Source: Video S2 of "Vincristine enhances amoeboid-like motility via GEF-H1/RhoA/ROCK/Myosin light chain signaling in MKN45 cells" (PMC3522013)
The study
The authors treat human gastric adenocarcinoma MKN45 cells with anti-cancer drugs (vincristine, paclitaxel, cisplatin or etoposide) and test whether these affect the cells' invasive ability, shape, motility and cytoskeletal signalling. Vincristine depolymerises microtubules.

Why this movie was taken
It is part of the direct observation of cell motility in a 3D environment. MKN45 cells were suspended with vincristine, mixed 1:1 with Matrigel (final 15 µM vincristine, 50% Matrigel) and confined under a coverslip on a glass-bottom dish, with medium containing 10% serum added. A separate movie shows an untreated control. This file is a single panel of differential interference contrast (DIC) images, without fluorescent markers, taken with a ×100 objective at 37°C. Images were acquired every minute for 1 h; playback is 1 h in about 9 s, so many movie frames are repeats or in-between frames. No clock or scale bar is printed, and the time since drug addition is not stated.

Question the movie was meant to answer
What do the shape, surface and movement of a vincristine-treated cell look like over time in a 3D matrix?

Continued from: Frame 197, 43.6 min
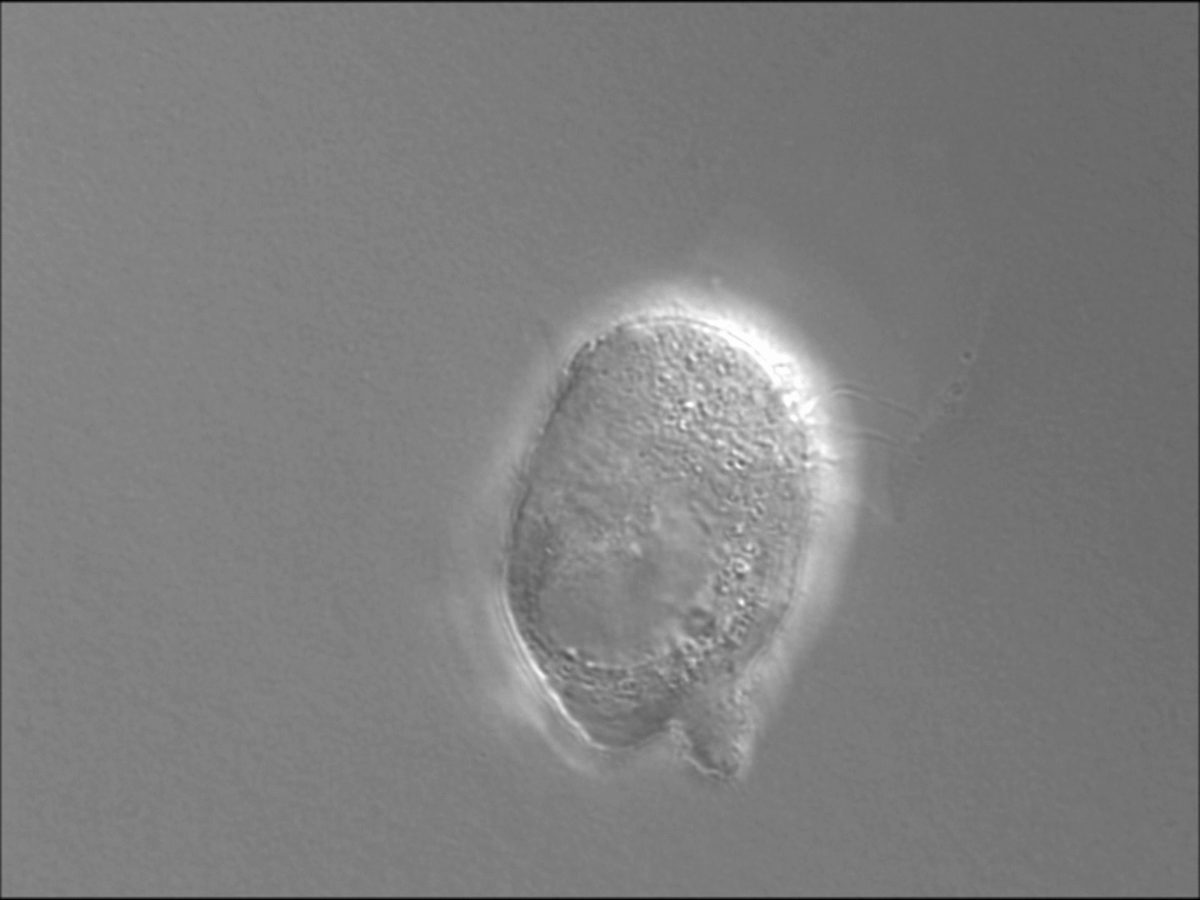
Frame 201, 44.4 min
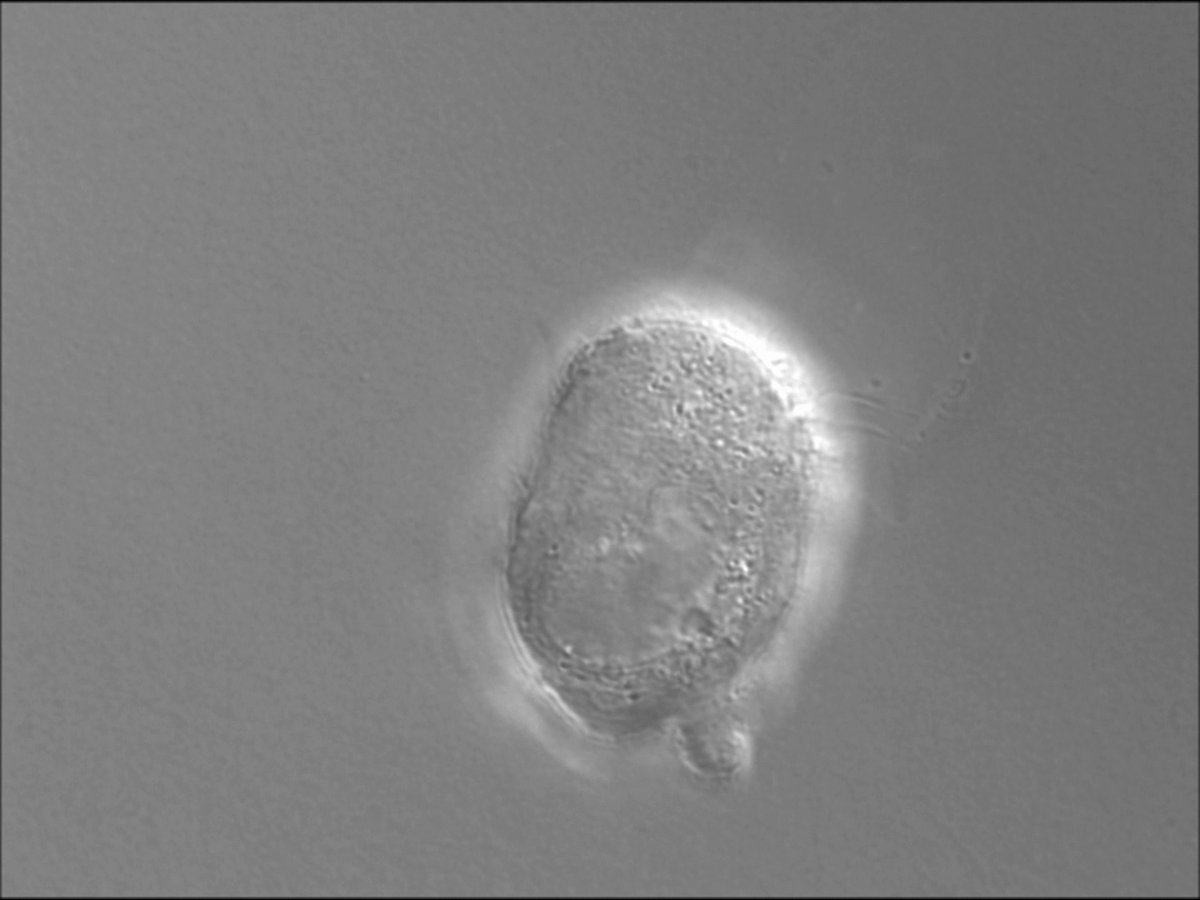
The cell is rounding up its narrow far-end projection while the neighbouring extension goes on withdrawing. This step is one ordinary acquisition interval, and the whole image changes no more than in other minutes, so a large focus shift is not needed to explain it. Granules and the nuclear region still look slightly different, and some depth drift is likely.

The rough-edged projection that had been lengthening now ends in a smooth, rounded knob on a pinched neck. Cytosol has probably inflated its tip, since blebs in other cells can expand within a minute, although a wider section of the same bleb would look similar. Its lengthening and then rounding favour a growing bleb. The tapering extension is shorter and blunter, continuing its steady withdrawal into the body, as expected if cortex there is pulling cytoplasm back. The anchoring strands keep straightening, consistent with recovering tension, but depth could also alter their curvature. The body keeps its place.

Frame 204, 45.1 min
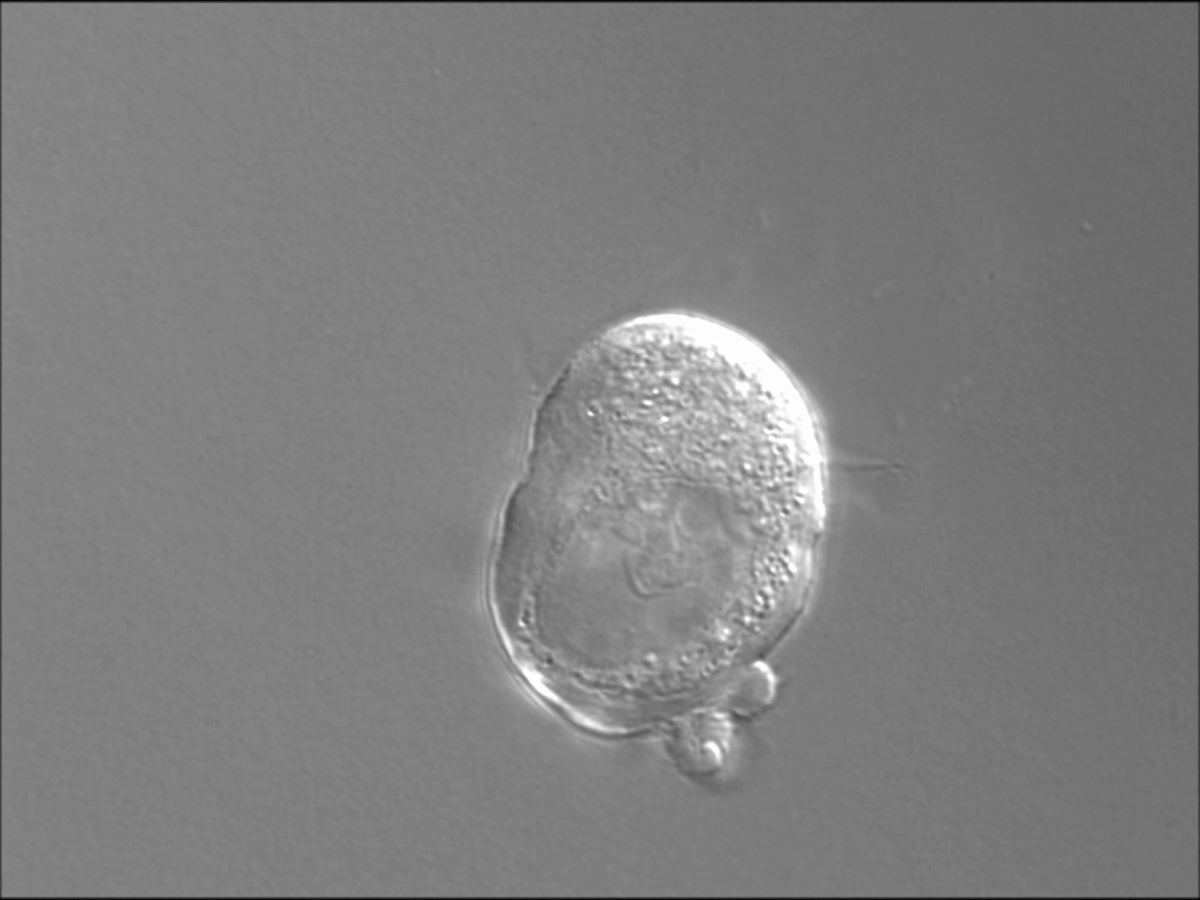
The cell is now sectioned nearer its middle, so this abrupt change mostly reveals its organisation and is not evidence of rapid remodelling. The image changes about twice as much as in a usual minute: the margin, organelles and fibres all sharpen or switch together while the body stays in place.

One large, clear region, probably the nucleus, fills much of the smooth lobe, with curved internal outlines that could be nuclear folds or nucleoli. Granules pack the other lobe and continue around this region as a thin belt, further supporting one cell. A granule-poor rim separates the belt from the taut far-end margin, so cytosol or cortex there excludes organelles.

Two rounded blebs sit side by side at the far end. The larger lies where the knob had just formed and is probably the same bleb, in focus. The smaller, smooth one could have inflated within the last minute or simply entered focus. The far-end margin beside them is smoothly rounded, as expected once the tapering extension has been drawn in, although the new plane alone could remove it from view. A shallow flank notch shows that the constriction has not wholly vanished.

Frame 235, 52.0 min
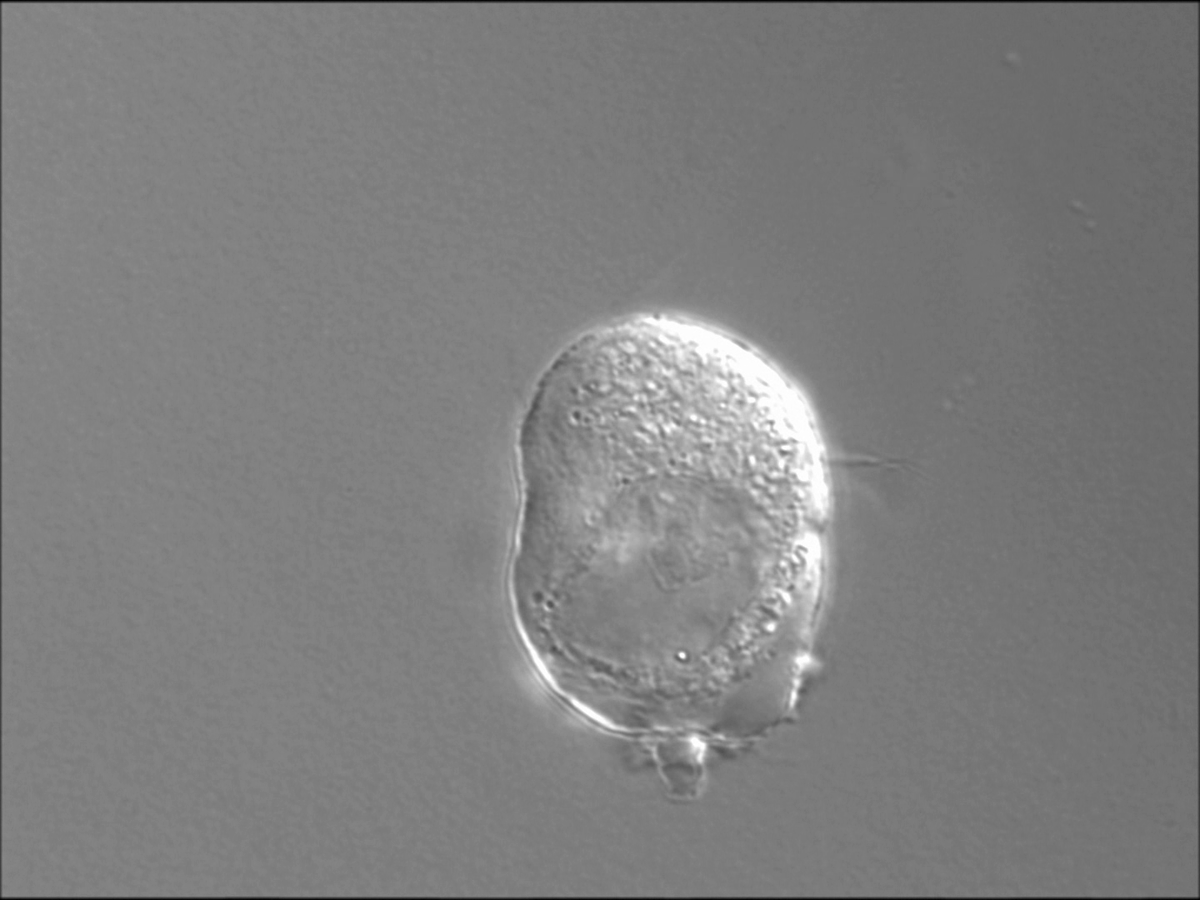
The cell is broadening one far-end bleb into its own margin while the neighbouring bleb collapses. From about 46 to 51 min the smaller, smooth bleb widens mainly at its base. Its pinched neck disappears and it becomes a clear, granule-poor shoulder continuous with the flank. Membrane probably peels from the cortex sideways, or the neck relaxes, letting in cytosol while organelles stay behind. This gradual growth shows real bleb activity, beyond the focus change suspected at 45 min.

By 52 min the shoulder's outer edge is ragged and spiky, perhaps wrinkling as actomyosin reassembles or catching on the gel. The granular neighbour shrinks to a narrow stub, most clearly after 51 min.

The smooth lobe's opposite side draws inward and the flank notch broadens into a shallow concavity, while a narrow slit marks the waist on the fibre-bearing flank. Contraction could push cytosol toward the shoulder. The long axis meanwhile turns by about 12°, with focus now steadier, so the smooth lobe really swings toward the fibre side in projection, by pivoting or rolling. The anchoring fibre persists and the cell gains no clear forward movement.

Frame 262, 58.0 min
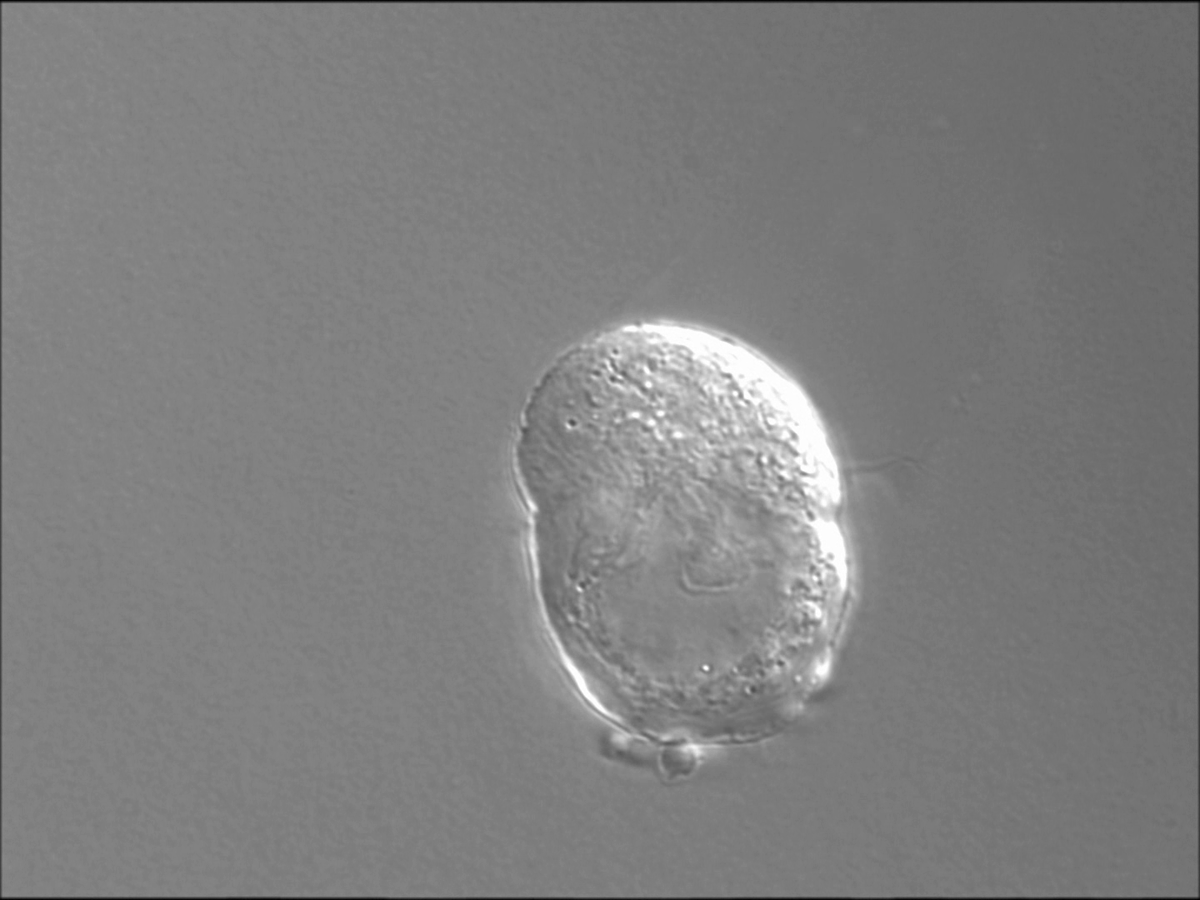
The cell is retracting the far-end shoulder and tightening its waist again. From about 54 min the clear shoulder rounds off and narrows while granules move closer to its margin, and its ragged edge dwindles to a small bright tuft by 58 min. Rebuilt actomyosin cortex is probably driving cytosol back, which supports the earlier wrinkling interpretation. The neighbouring stub also shrinks to a small round knob.

From about 53 to 55 min the shallow flank concavity sharpens into a notch, and the slit already present on the opposite flank deepens. The smooth lobe shifts sideways by a small amount toward the anchoring fibre, carrying the nuclear contours with it and turning the long axis by another 7° or so, while the granular lobe stays nearly in place. Cortical contraction at the waist could bend one cell this way, but rolling, or two adherent cells sliding, would look similar, so the one-cell reading is less secure than I suggested. The fibre becomes wavy, consistent with slack as its base approaches its held tip. The body deforms and pivots without sustained travel.

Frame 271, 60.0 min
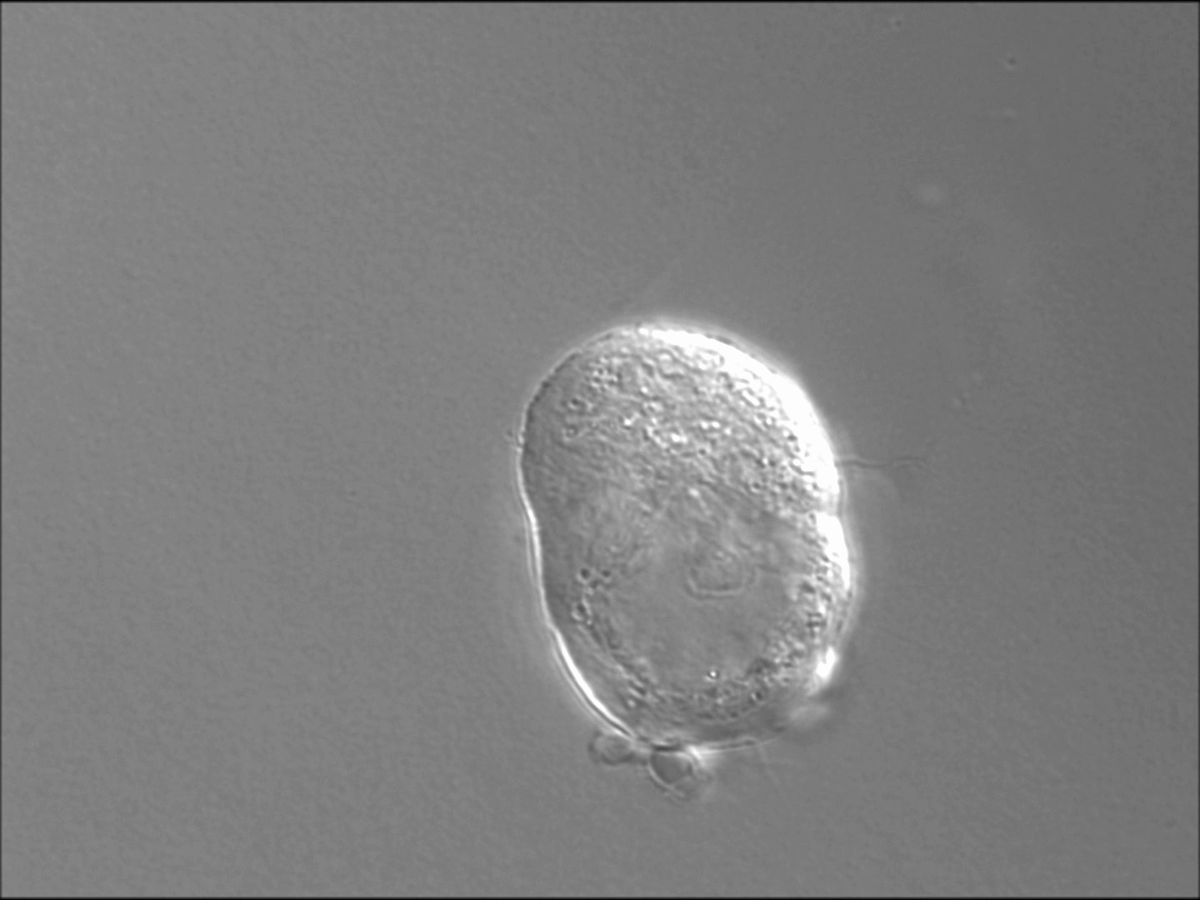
The cell ends the hour still blebbing, with its waist loosening again on one flank. The small knob at the far end widens modestly between 58 and 60 min, and the flattened remnant beside it becomes angular and then round. Next to the bright tuft left by the shoulder, a faint, blurred pouch also enlarges outward, probably a bleb lying outside the focal plane. Cytosol is probably entering these sites as pressure finds weak or incompletely rebuilt cortex, although granules and nuclear contours also change focus, so part of this growth may be optical.

The sharp notch on the flank away from the anchoring fibre softens into a shallow concavity while the opposite notch persists. Contraction there probably relaxes locally, or the cell rolls slightly; a closed ring around the whole waist would be expected to loosen more evenly. The fibre remains, and the long axis has stopped turning for now.

Over the hour, slow blebs form and retract repeatedly while the body pivots by about 60° and shifts only about a fifth of its length. This fits high contractility with poor conversion into movement, but linking it to microtubule loss needs the untreated control.

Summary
In this MKN45 cell, or possibly adherent pair, cortical tension probably drives cytosol through weak patches of membrane–cortex attachment, forming blebs that a rebuilt actin cortex then retracts. A bleb beside the upper cleft peaks by about 4 min and is nearly gone by 16 min. The flank bleb re-inflates by 16 min and becomes a stub by 36 min. Blebbing is then seen mainly at the smooth lobe's far end: from 37 min one bleb is drawn back into the body while its neighbour lengthens and rounds up by 44 min; another broadens into a clear shoulder by 51 min and retracts by 58 min; small blebs swell at 60 min. The waist tightens and loosens, while granules stay largely outside the clear, probably nuclear, region. Only the jump at 45 min is mainly a focus shift.

The slower event is a turn. The body's long axis swings about 60° in one direction over the hour, and its centre ends displaced by roughly one-fifth of its length. The outermost matrix bead shifts by only about 2% of the body length through 44 min, so stage drift does not explain the movement until then; it cannot be followed across the focus jump.

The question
The treated cell is a compact, rounded body, alternating between two-lobed (0 min) and more oval (36 min), with no elongated leading protrusion. Its surface is mostly smooth, with a few large, slow blebs (16, 45 and 60 min) and thin fibres into the gel. Blebs form, persist and retract over minutes. The body rolls or pivots and shifts slightly, but shows no sustained migration.

The paper's untreated movie looks different: that cell starts as a drawn-out teardrop with a ruffled, spiky narrow end, becomes almost round by about 35 min, ends with a newly ruffled margin, shows no comparable large blebs in the frames sampled, and its centre moves about twice as far in the image. A second treated cell is also rounded, with clustered surface blebs, and moves less than either. This fits a drug effect on shape and protrusion type, but there is only one untreated cell, it starts in a different shape, and its stage drift cannot be checked. In endothelial cells vincristine and other microtubule-depolymerising agents induce blebbing; with the related agent IMB5046 this requires GEF-H1, but IMB5046 does not bleb NCI-H460 carcinoma cells (PMC7339229), so the link is cell-type dependent. No microtubule, actin or RhoA marker tests it here. Fast or out-of-plane blebs may be missed at one-minute, single-plane sampling.

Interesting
1. The cell may pivot around its anchored side: the strand-bearing edge stays nearly fixed while the smooth lobe swings through about 60°. This could mean that tethers resist travel and convert force into rotation. Confidence is high for turning in projection, low for cause. Test with matrix beads, 3D imaging and laser cutting of the strands.

2. Some blebs last 15–20 min, far longer than typical blebs elsewhere. Cortex may rebuild slowly, or narrow necks may limit cytosol return. I am fairly sure of the persistence, unsure of the mechanism. Image membrane, F-actin, ezrin and myosin II together, with ROCK or myosin inhibition and several untreated cells.

3. The probable nucleus contains curved contours and rounded compartments (0, 45 and 60 min). These could be folds or lobes from cortical or microtubule changes, a slipped mitosis, nucleoli, or vacuoles. The untreated cell also has rounded bodies inside its clear central region, so they need not be drug effects. Confidence is low. Test with DNA and lamin labels in 3D, following cells from before drug addition.

